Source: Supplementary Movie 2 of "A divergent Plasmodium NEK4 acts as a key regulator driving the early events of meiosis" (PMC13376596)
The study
The authors study NEK4, a NIMA-related kinase, in P. berghei during the hours after fertilisation, when the round zygote enters meiosis and begins to develop into a motile ookinete. They use live imaging, expansion and electron microscopy, a nek4 knockout line, and transcript and protein profiling.

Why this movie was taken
It is part of the basic live description of early zygotes. It is a wide view of many living zygotes in one field, filmed from 2 hours after gametocyte activation. The parasites carry NEK4 tagged with GFP at its own gene locus (green); no knockout or drug is used. Hoechst (blue) stains DNA and so marks nuclei. Single panel, widefield fluorescence. The printed clock is minutes:seconds from the start of filming and runs from 00:00 to 09:00, with 55 frames, so about 10 s apart. Scale bar 5 µm. The paper does not say what the blue objects outside the green cells are.

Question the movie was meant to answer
How are the NEK4-GFP signal and the nucleus arranged in living zygotes, and does either change in position or shape over several minutes?

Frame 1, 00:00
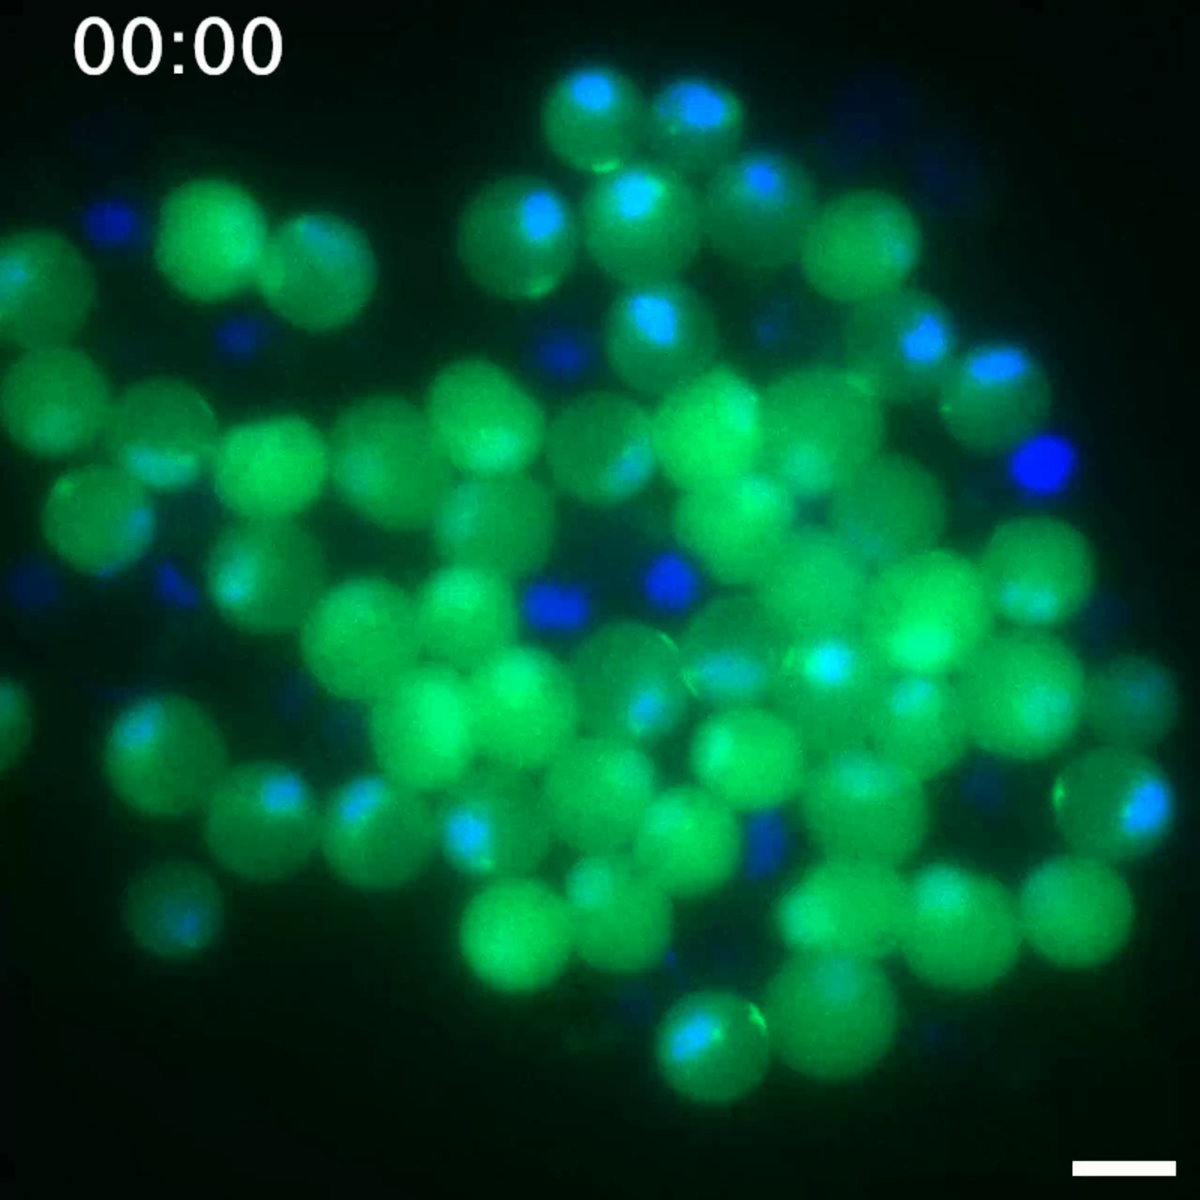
These round cells are living *P. berghei* zygotes, each enclosing a nucleus in a cytoplasm carrying NEK4-GFP from its own locus. From other work, NEK4 is required for zygote differentiation and meiosis [PMC11414920]; female gametocytes supply it, and the zygote needs it to replicate its DNA to about four genome copies. Over the following hours the sphere polarises and grows out into a motile ookinete. Unfertilised females could also be round and NEK4-positive, so shape and GFP alone do not prove that every cell is a zygote. The movie asks whether NEK4 and the nucleus hold their arrangement over nine minutes.

At two hours the cells are still spherical, about 5-6 µm across, with no protrusion. NEK4 is mostly diffuse through the cytoplasm, but in the sharper cells it also concentrates in a short patch at the cell edge, usually on the far side from the off-centre nucleus, about 130-180° away. In at least two cells a small NEK4 focus also touches the nucleus. These spheres therefore already seem to have an axis. In other work, the membrane proteins ISP1 and ISP3 already form a polarised rim patch in activated females and zygotes, at what becomes the apical end [PMC3828762], so this NEK4 patch probably marks the future apical pole, perhaps with microtubules. Cells lacking a patch may simply be out of focus in widefield. The Hoechst-positive bodies lacking NEK4 remain unidentified.

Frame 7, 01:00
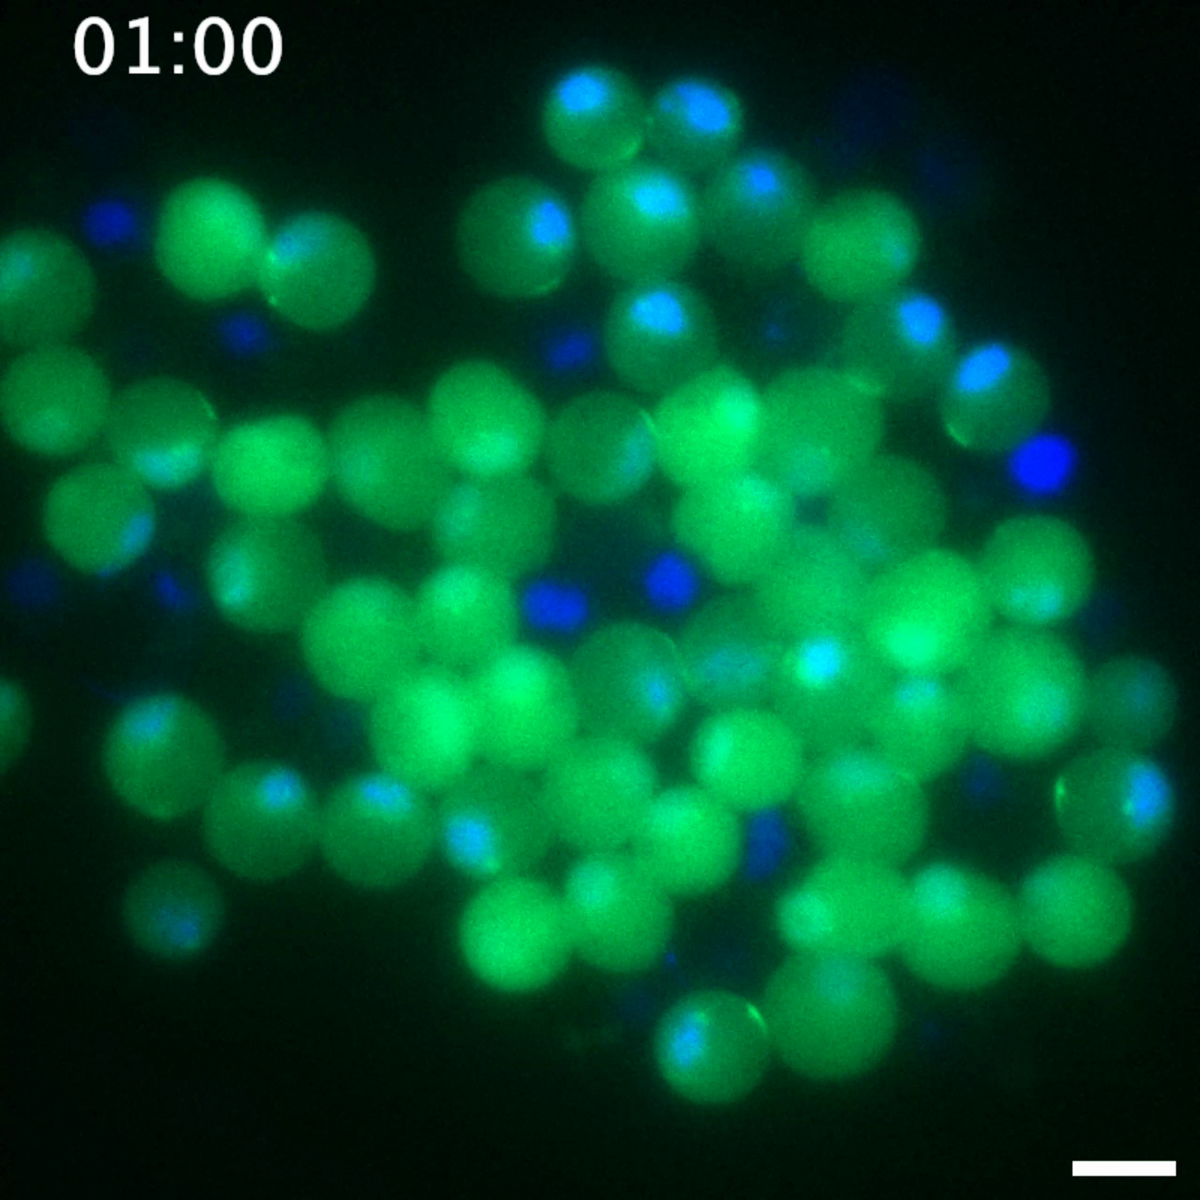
The zygotes stay spherical, but within a minute several nuclei swing around the cell periphery while the cells hardly change place. In the uppermost cell, the nucleus and the NEK4 patch on the far side shift in the same rotational sense. In a zygote at the outer edge of the cluster, the elongated nucleus tilts around 00:50 as a NEK4 patch becomes clear at the opposite rim. Those two could be whole cells rolling in place, or nucleus and patch linked, perhaps through microtubules.

Two other zygotes suggest that the nucleus also moves on its own. In an upper zygote with a lower-rim patch, the nucleus swings nearly 30° down the flank while the patch keeps its place. In the lowest zygote of the cluster, the nucleus tips by nearly 30° with a NEK4 focus at its end, and the rim patch again stays put. A fixed patch shows that the cell is not turning in the plane of view.

Other zygotes keep both structures almost fixed, so the motion is not stage drift. On the sparse side, a tiny NEK4 dot, much smaller than a patch, travels about 2 µm along a rim between 00:40 and 01:00. Patches fade or come into view over tens of seconds, which a focus change could explain. The axis needs a caveat: some patches lie to the side of the nucleus rather than opposite it.

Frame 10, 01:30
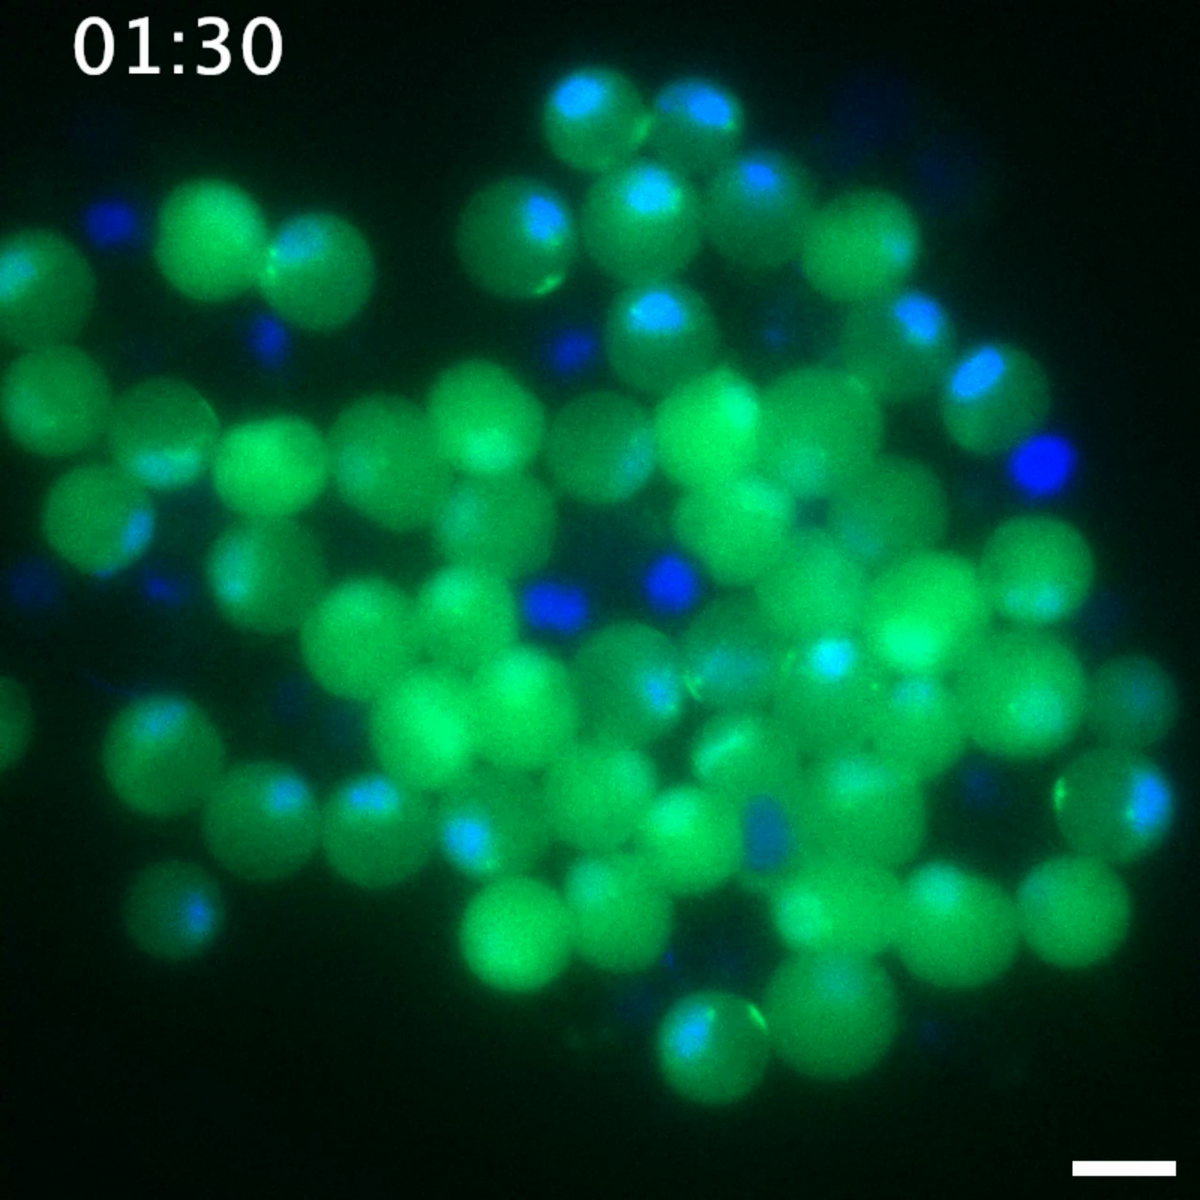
One NEK4-positive cell near the middle of the cluster suddenly opens into the dark space beside it, which holds an unidentified Hoechst body. Until 01:20 the cell is round and bright and the space is dark; by 01:30 its diffuse NEK4-GFP has dropped by about a fifth while the space nearly doubles in brightness. The total signal over the pair does not fall, so the protein has moved rather than been degraded or lost through defocus. The membrane has probably broken or fused where the two touch. The space may be a NEK4-negative cell or a pocket sealed by its neighbours; nothing here identifies it. Light damage is a possible cause. The nucleus stays in place and keeps more NEK4-GFP than the diluted cytoplasm around it, so the nuclear pool exchanges more slowly.

Elsewhere, zygotes stay round while patches change view. On the outer edge, one loses its clear NEK4 patch between 01:10 and 01:20 although its nucleus moves little; in the middle, fine curved NEK4 structures sharpen between neighbours, possibly on both facing edges. In the uppermost cell, the patch keeps climbing the side. Patch and nucleus therefore need not come into view together, but a focus change could explain this without local NEK4 turnover.

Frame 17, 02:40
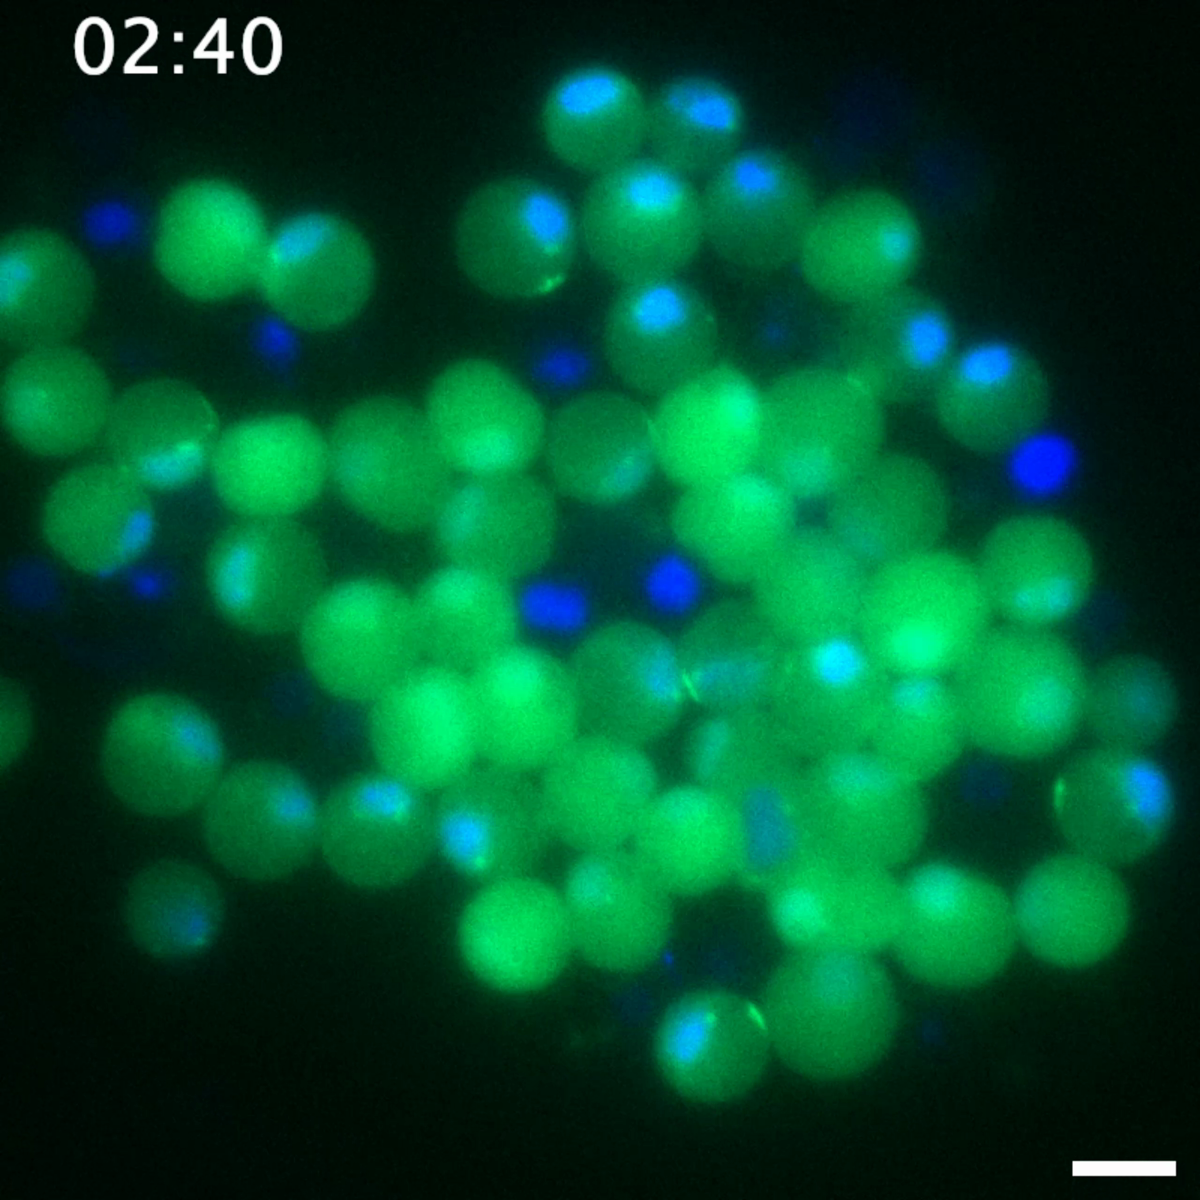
At least one zygote now turns as a whole, while others move the nucleus alone. On the sparse side of the cluster, a NEK4 patch appears low on one rim around 01:40 and runs about 90° to the top by 02:00, and the nucleus swings the same way by nearly the same angle. An equal turn in 20 s suggests whole-cell rolling, or one coupled internal turn, not NEK4 assembling and dissolving. By 02:40 that patch is no longer distinct. On the opposite flank, another nucleus swings toward the top of its cell and its long axis turns with it.

In the uppermost cell the two part company: the patch continues up the side while the nucleus swings back toward it, so structures that began on opposite sides become neighbours by 02:00-02:10. In the lowest zygote, the nucleus rocks while its patch stays put. Nucleus and patch are thus not rigidly tied. A tiny NEK4 dot also climbs the rim of one upper zygote from 02:00. Patches hold steady on several other rims, and the curved structures between two neighbours persist, so these assemblies can outlast a minute.

The opened cell finishes sharing its NEK4-GFP with the space beside it: by 02:40 the two are equally bright, as expected of one joined, enclosed compartment. Its nucleus also loses its excess NEK4, more slowly than the cytoplasm did.

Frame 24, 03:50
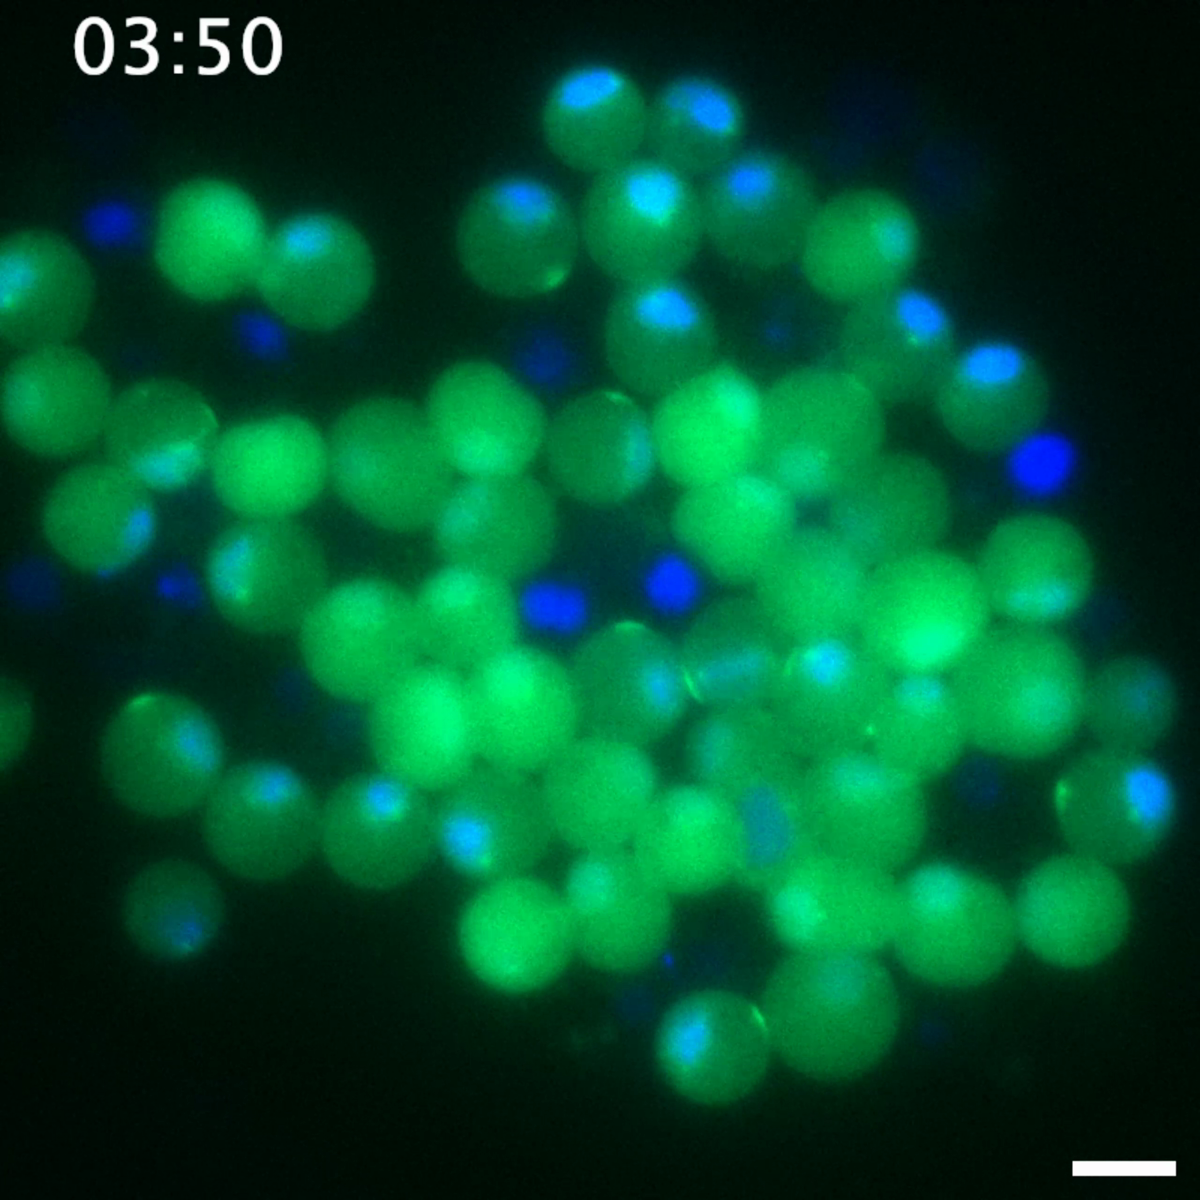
Several zygotes move their nuclei again, some together with the NEK4 patch and some without it. In a zygote at the inner edge of the cluster, the nucleus swings gradually from lower flank to side while the patch runs ahead along the rim from side to top, both in the same sense and by about 30-55°, within a cell that stays put. That fits rolling or a linked internal turn, not NEK4 dissolving and re-forming.

The upper zygote with the lower-rim patch behaves differently: between 03:10 and 03:40 its nucleus swings about 50° from the flank to the top while the patch stays within a few degrees. The angle between them opens from roughly 100° to 145°, with the patch at the rim throughout. A rigid roll keeps that angle fixed, so the nucleus probably moves inside this cell. In fission yeast, dynein pulling on microtubules hauls the meiotic nucleus back and forth [PMC4359684]; a comparable pull is a reasonable guess here, but no motor is labelled. In the uppermost cell, a NEK4 focus now rides one tip of the elongated nucleus as it tilts, as a microtubule attachment site might.

Patches also become visible on two zygotes whose nuclei hardly move, so local recruitment remains possible, though focus changes could reveal them too. Other patches, including the curved structures between neighbours, persist, and the intact zygotes stay spherical without outgrowth.

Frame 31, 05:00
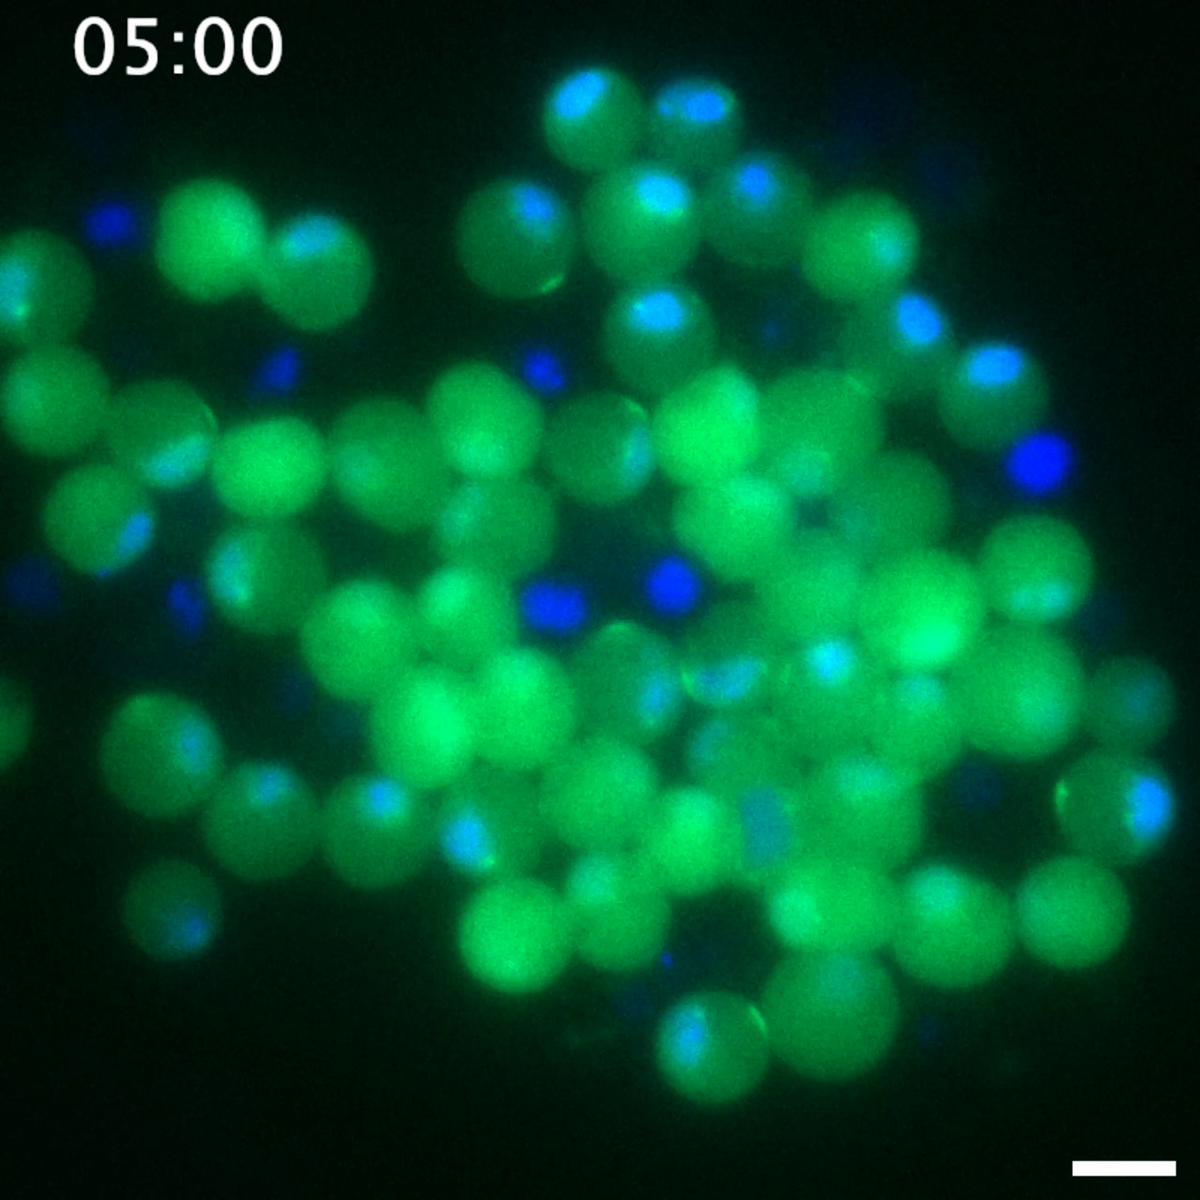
The nucleus and the NEK4 patch keep moving by unequal amounts. At the inner edge of the cluster, the zygote whose two structures had travelled together reverses in part: its patch slips back from the top of the rim toward the nucleus by about 04:10, then stays there, while the nucleus hardly moves. Either the patch can slide or re-form along the cortex, or this cell rolls about an axis passing near the nucleus.

In the upper zygote with a lower-rim patch, the nucleus swings back from the top toward its shoulder by about 25°, and the patch holds its place. That cell therefore has not simply rolled back; its nucleus has probably returned inside it. Back-and-forth travel against a fixed rim mark fits an alternating pull better than a one-way drift, though no force is measured.

In the uppermost cell, the nucleus stands steeply on the flank from 04:10 to 04:40 with a NEK4 focus at its tip, then lies back under the top rim by 05:00; its neighbour's nucleus changes outline too. Flattened nuclei turning could explain both, though real deformation is possible. Patches on two outer zygotes persist and another fades. The intact cells stay round, and the joined compartment is little changed.

